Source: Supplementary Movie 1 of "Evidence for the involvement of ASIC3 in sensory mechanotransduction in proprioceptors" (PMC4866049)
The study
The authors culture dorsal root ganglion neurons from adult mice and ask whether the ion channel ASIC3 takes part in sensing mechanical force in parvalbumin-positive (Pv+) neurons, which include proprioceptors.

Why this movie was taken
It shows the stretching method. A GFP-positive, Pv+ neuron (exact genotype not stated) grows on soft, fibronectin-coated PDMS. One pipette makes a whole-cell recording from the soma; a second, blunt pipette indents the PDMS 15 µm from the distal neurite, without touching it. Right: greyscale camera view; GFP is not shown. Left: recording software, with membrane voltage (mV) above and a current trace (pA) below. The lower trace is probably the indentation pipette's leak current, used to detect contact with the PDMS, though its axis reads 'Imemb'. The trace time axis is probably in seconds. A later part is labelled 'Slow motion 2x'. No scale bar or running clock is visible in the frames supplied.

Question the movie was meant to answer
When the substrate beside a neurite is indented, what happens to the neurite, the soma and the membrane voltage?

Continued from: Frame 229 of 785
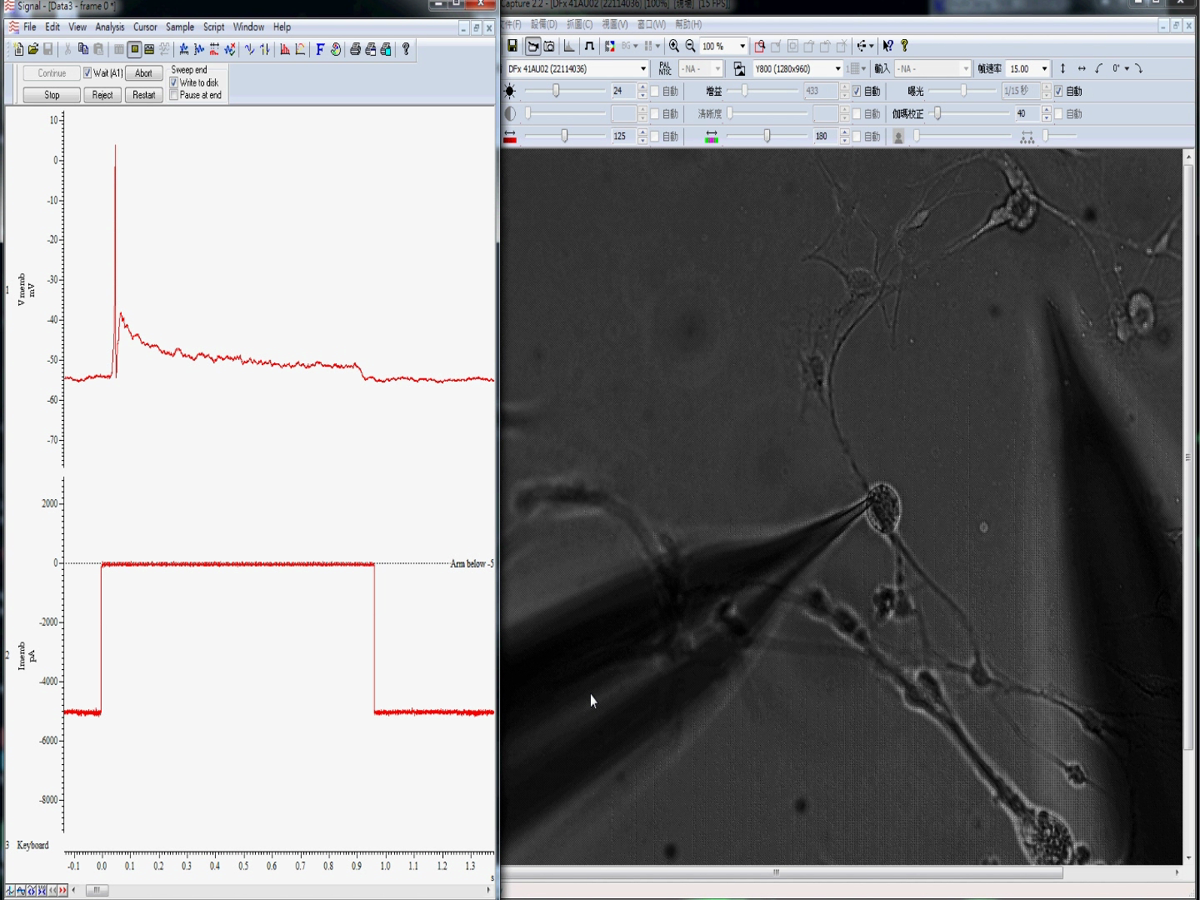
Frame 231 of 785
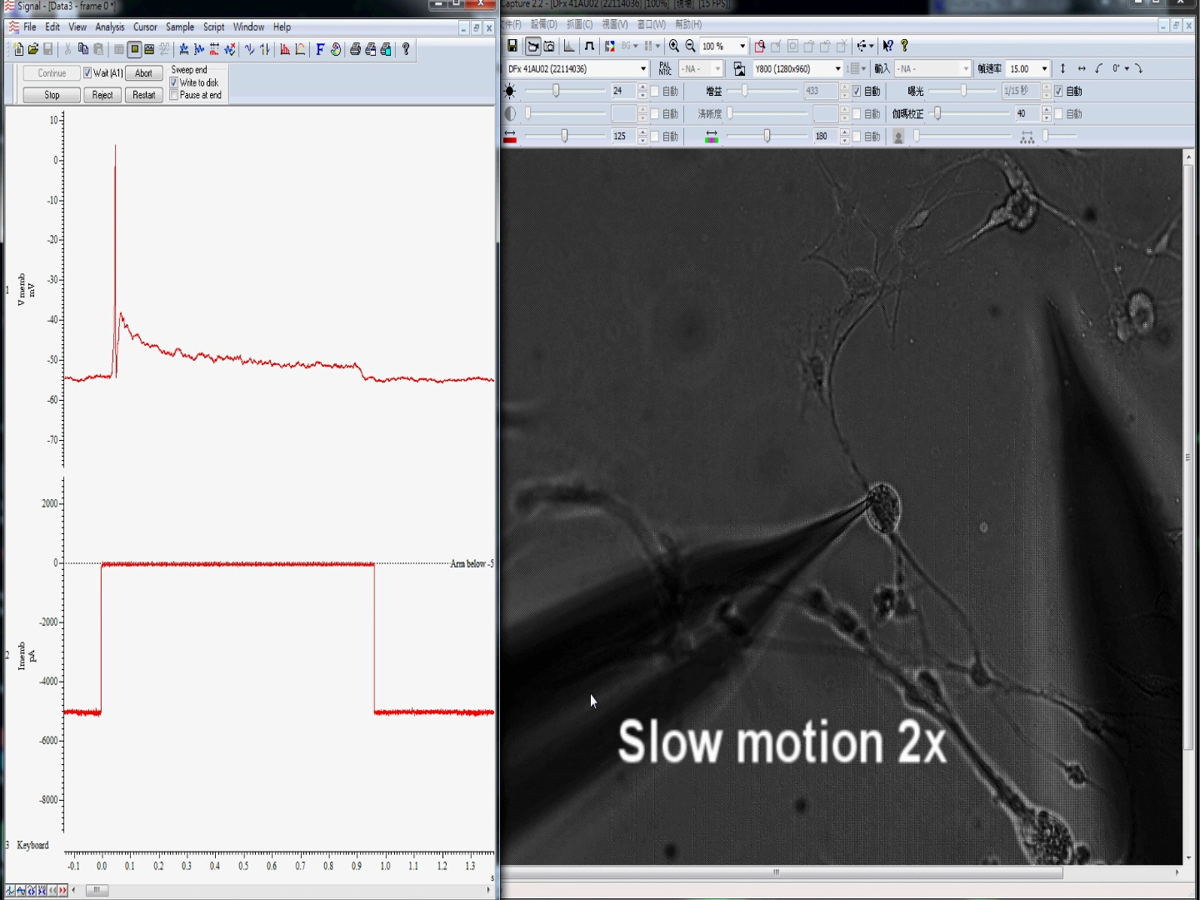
The neuron does not visibly change: its soma, neurites and neighbouring cells hold their positions, and the voltage sweep is still the stored earlier trial. The "Slow motion 2x" label that now appears supports my reading that the movie has cut back to replay the indentation. The neuron is therefore shown in its state before loading, and its present positions say nothing about recovery after the pipette lifted.

Any spike that follows in this replay will probably be the same event, so it would not add a third trial or strengthen the case for reproducibility. What slower playback could clarify is how strain spreads from the tip through the PDMS to the neurites, but only if the recording holds enough separate camera images. Electrical latencies should still be read from the sweep's own time axis, and the capture rate still limits how closely movement can be matched to voltage.

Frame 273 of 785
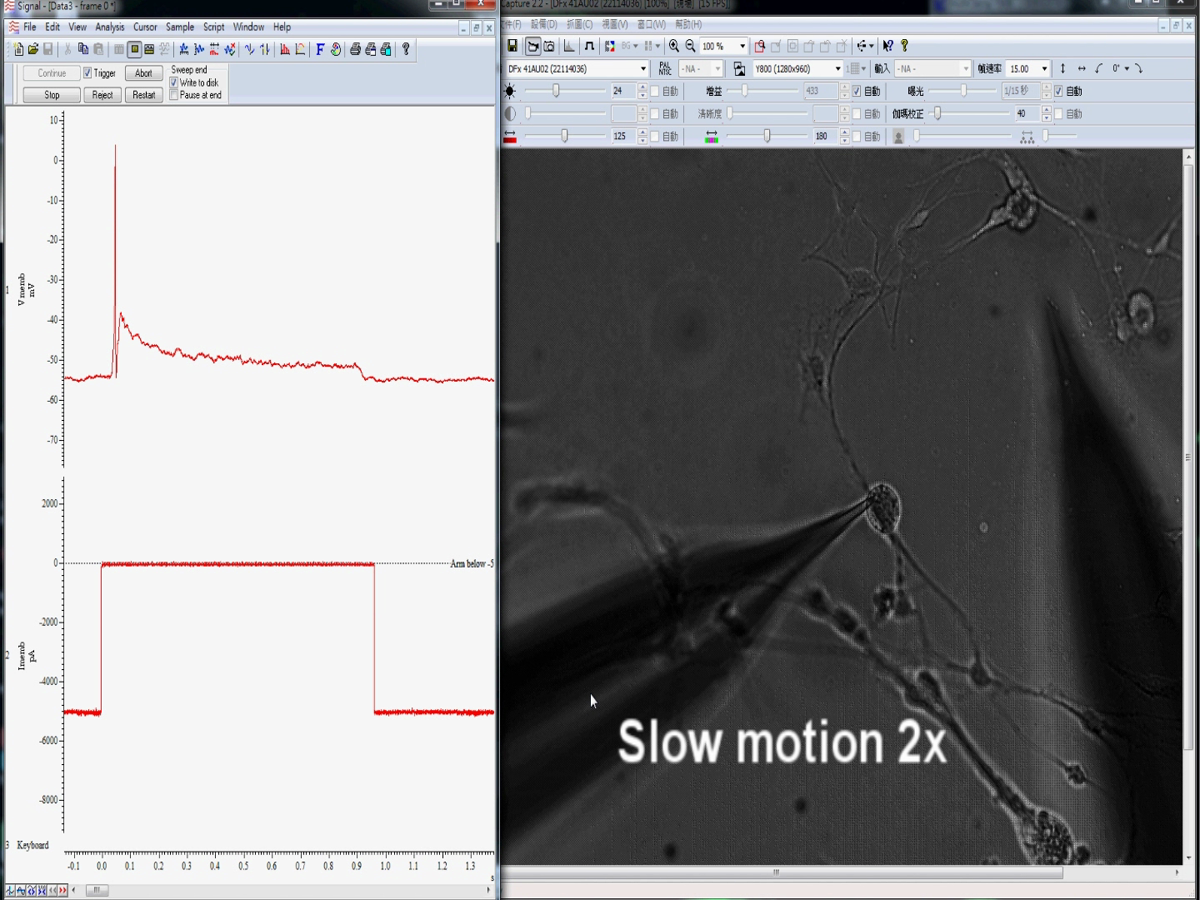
The neuron stays at mechanical rest. Its soma, the neurites leaving it and the neighbouring cells hold their positions, and the indenting pipette remains out of focus, so the PDMS shows no sign yet of passing tension into the distal neurite.

The software's label has changed from "Wait (A1)" to "Trigger" while the stored spike stays on screen. In the first pass the label made this change repeatedly before any new sweep appeared, so it does not show that contact has occurred or that the neuron is responding. The recorded sweeps suggest what will matter once it does: in both trials the membrane stays flat for roughly 40 ms after contact, and only the last 10 ms or so before the spike shows a rising foot. Stretch-gated current therefore probably does not charge the membrane over the whole contact-to-spike interval; the tip may first have to push far enough for strain to reach the neurite. A still image could also reflect camera or display lag, or strain too small to see.

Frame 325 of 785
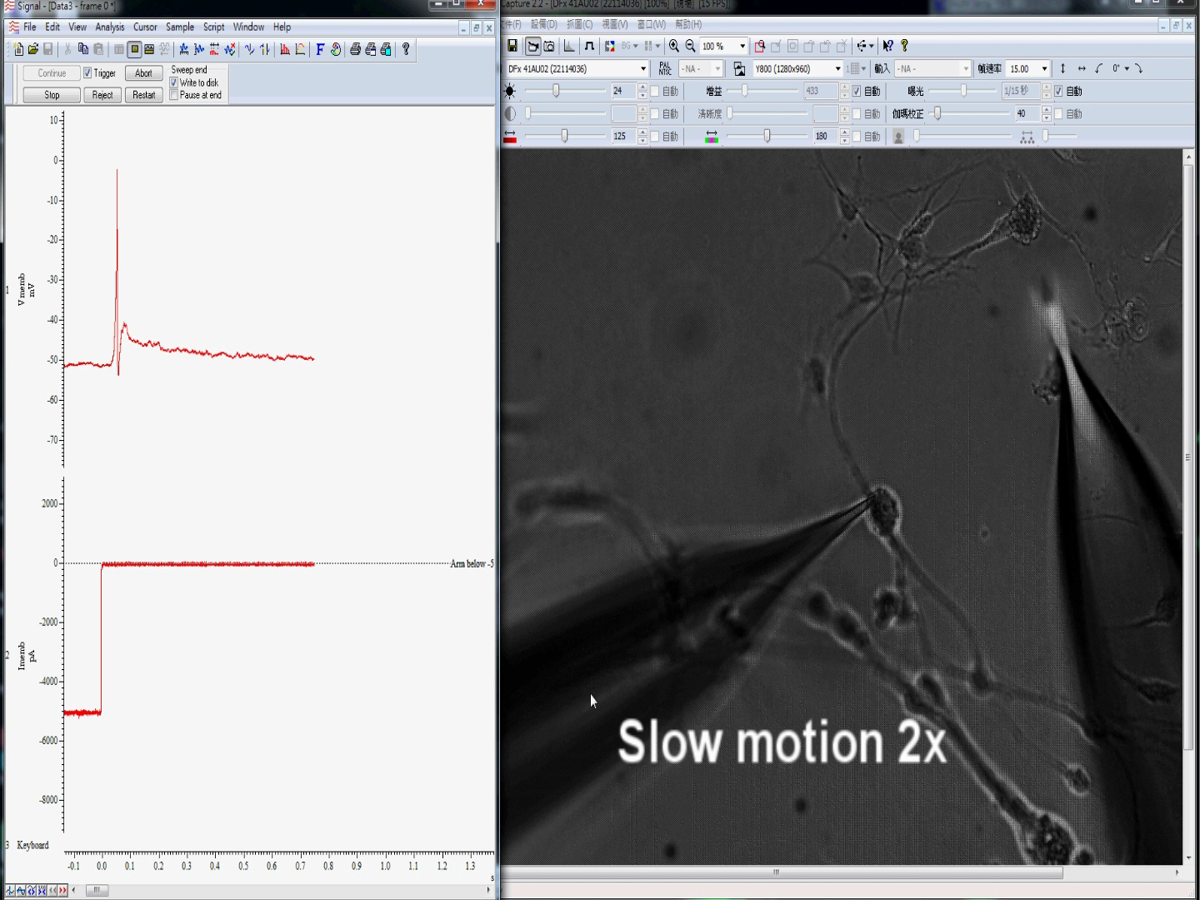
The neuron passes from rest through its spike into the partly adapted, depolarized state of a held stretch. The sweep repeats the −51 mV rest, −2 mV spike, −41 mV rebound and creep to about −49.5 mV by 0.75 s, which supports this being the same trial replayed, not independent evidence.

The spike appears on screen while the tip is still nearing focus and nearby cells are unmoved; only at the next refresh, when the sweep has reached 0.75 s, are the neighbouring cells drawn toward the tip. Because the lower trace puts contact about 55 ms before the spike, this order probably reflects camera and screen lag. Slower playback adds no images between these two states, so it does not resolve how strain first reaches the neurite.

Displacement is large beside the tip and small at the soma, but structures far from the tip shift together by about a tenth of a soma length, so movement alone does not prove that the visible neurites between are stretched. The soma also loses some sharpness, and the recording pipette may hold it while the PDMS sinks and slides. Its relative stillness therefore does not show that little strain reached it: some channel opening at the soma remains possible.

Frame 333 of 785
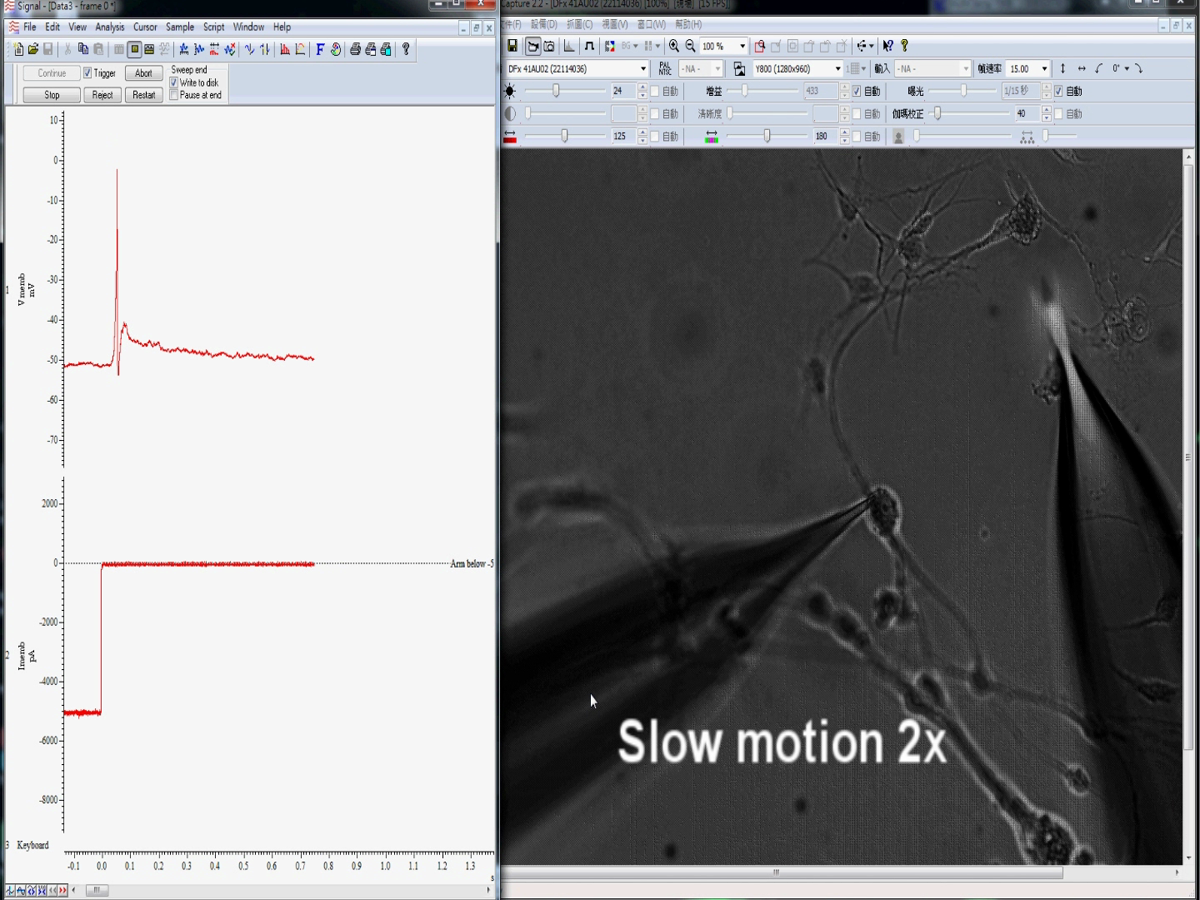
The neuron appears to stay in the held phase of the stretch, with no mechanical change visible. The soma, the neurites leaving it, the branch point on the longer neurite and the round cell drawn toward the tip keep their displaced positions. A few nearby outlines look slightly crisper, but as video compression settling on a repeated image would make them, not as the pipette starting to lift.

The voltage sweep still ends near −49.5 mV at 0.75 s, so neither panel has been redrawn and the display says nothing about voltage or substrate after that point. The stillness therefore cannot be used to judge whether the PDMS or the adhesions creep. Channel inactivation, potassium current and relaxation of the membrane, cytoskeleton or adhesions all remain possible causes of the decaying depolarization, most of which came before this image.

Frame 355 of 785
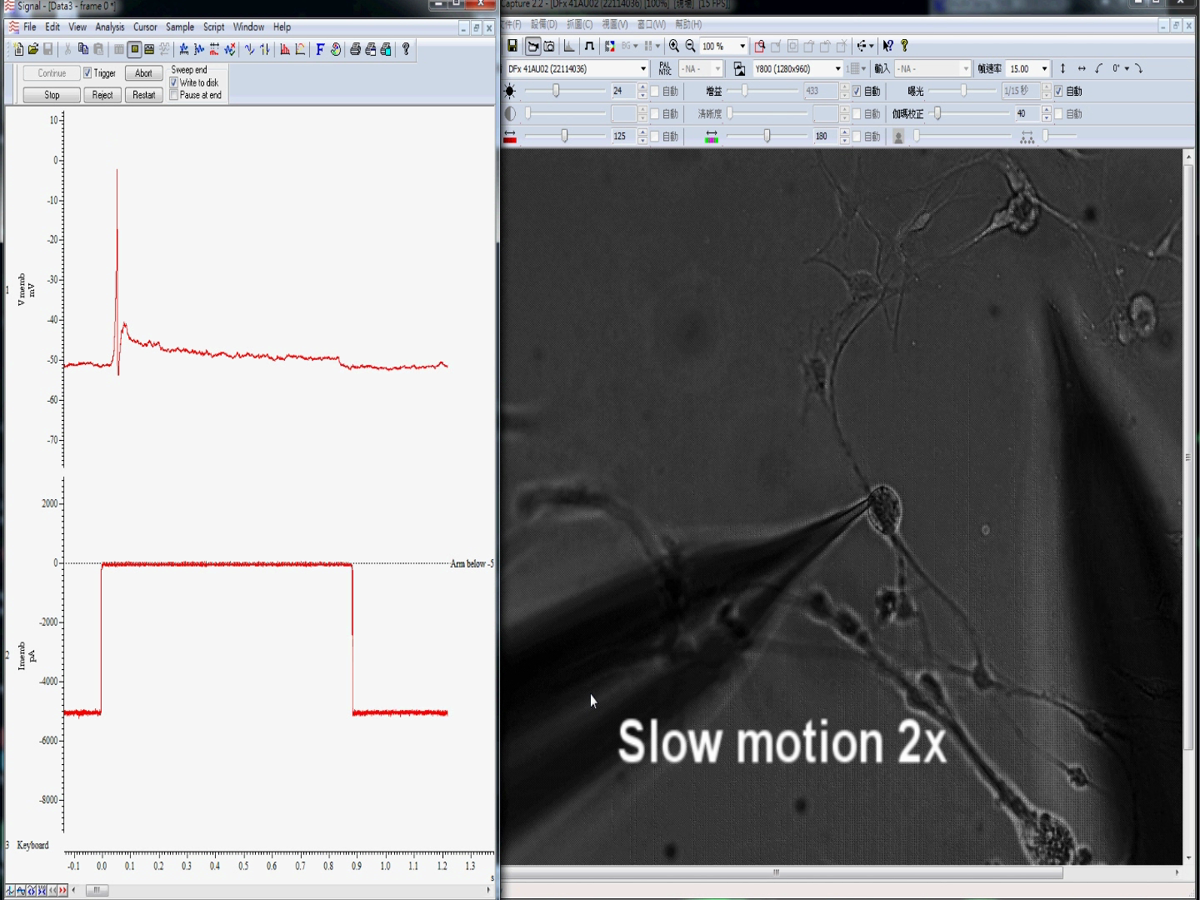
The neuron is unloaded: it first stays in the held stretch, then recovers as the indenting pipette rises out of focus. The cells drawn toward the tip shift back away from it, and the soma and both neurites become sharp again. For the soma and nearby neurites the sideways return is only a few percent of a soma length, so their deformation was probably largely vertical, as a broad dip in the PDMS carried them below focus. That raises the possibility that the soma membrane was loaded too, so the recording alone cannot place the active channels in the distal neurite. In earlier work with this method, however, neurite-free DRG neurons did not change potential when the PDMS was indented 100 µm from the soma, and changed by less than 10 mV within 30 µm [PMC2627935], which favours a neurite origin.

The sweep repeats the same trial's drop just before contact is lost, then runs to about 1.2 s near −51 mV. Its small late bump, roughly 1 mV, comes about 0.3 s after release, so it is more likely baseline fluctuation than an off-response. The neurites show no breakage or retraction, consistent with elastic recovery apart from the small shared offset seen earlier.

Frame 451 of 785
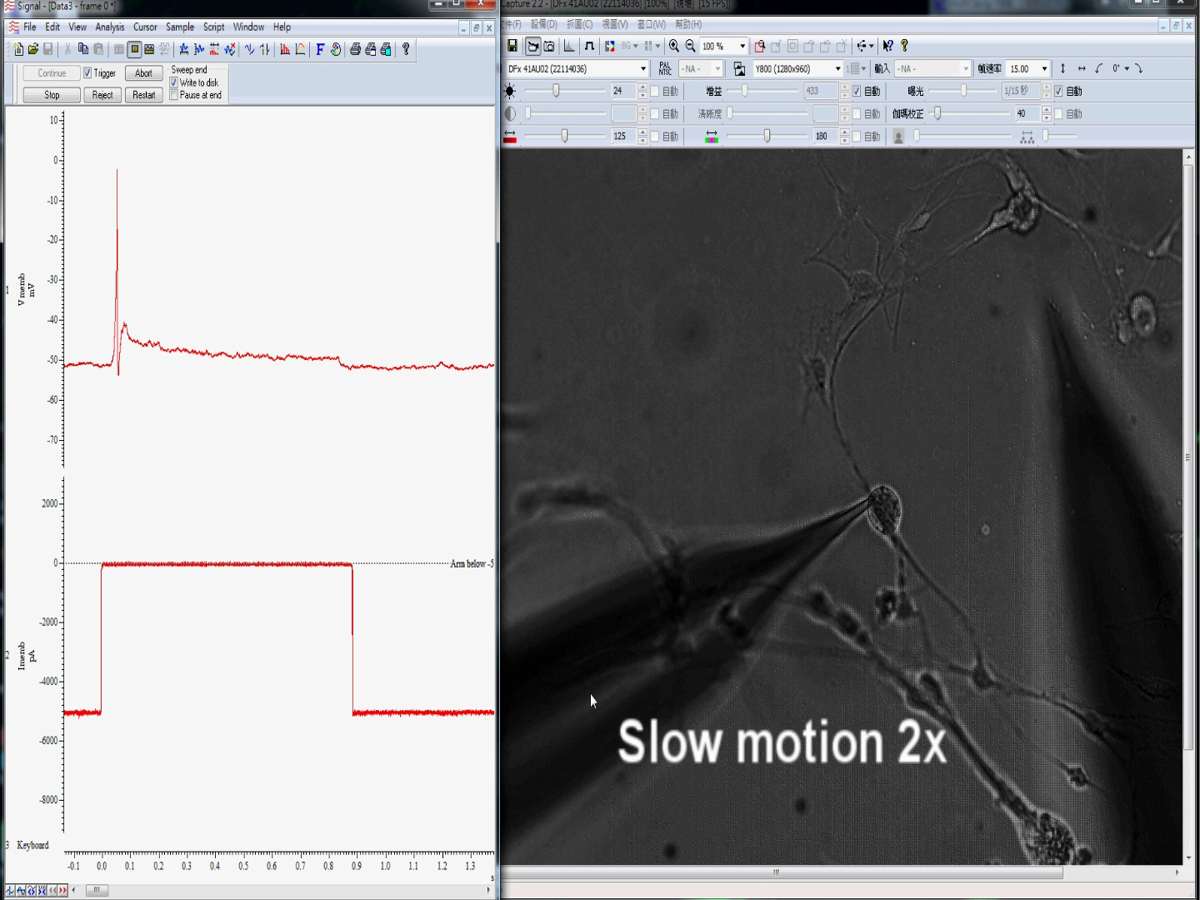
The neuron stays at rest after the stretch. Its membrane holds near −51 to −52 mV for the half second between loss of contact and the end of the sweep, about 1.4 s, with no afterdischarge and no lasting shift from its pre-stretch level beyond about 1 mV. The late bump falls back and small wobbles follow it, which fits my reading of baseline fluctuation. A torn membrane or a loosened recording seal would probably have left a sustained depolarization, so the earlier voltage response looks reversible rather than a sign of injury.

The soma, the branch point of the longer neurite and the cells near the indenting pipette keep their recovered positions and focus. Because this still period follows the visible release, it does count as evidence of recovery: any further settling of the PDMS is at most about 1% of a soma length, and no neurite retracts. The screen was captured only about once or twice a second, so faster movement could be missed. The completed sweep then stays unchanged on screen, so it says nothing about later voltage, and it remains the same replayed trial.

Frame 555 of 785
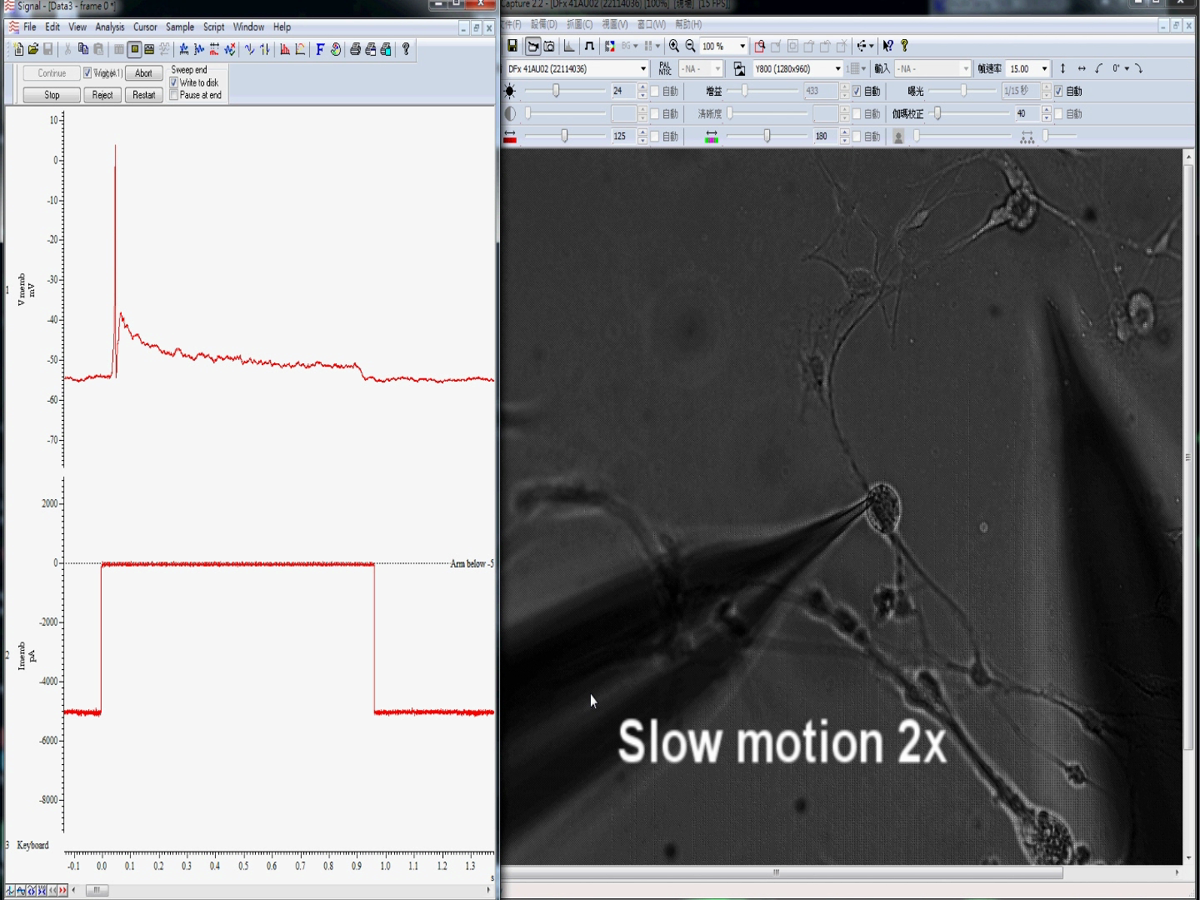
The neuron is back at mechanical rest before loading, not responding anew. The −54 mV stored sweep returns abruptly and the software again reads "Wait (A1)", so the movie has cut to another replay of the same indentation. The label finally shows "Wait (A1)" and "Trigger" superimposed, which suggests that slow motion blends frames and adds no real time resolution for matching strain to voltage.

The cut places the neuron after release beside its pre-stretch state. They do not quite coincide: the neurites, the neighbouring cells and the bare PDMS all jump by about 6% of a soma length in one direction, and the soma by about 3%. Because the jump is the same near the tip and far from it, the PDMS and its attached neurites had probably recovered their shape almost fully, while the dish had slipped slightly under a soma steadied by the recording pipette. A small lasting shear at the soma's attachments is possible.

The stored trial's membrane returns to about −54 mV after release, so the later trial's −51 mV rest probably developed between trials. Slow drift in the recording or in resting conductances could explain it better than stretch-gated channels left open by the first indentation, though delayed effects of that stretch cannot be excluded.

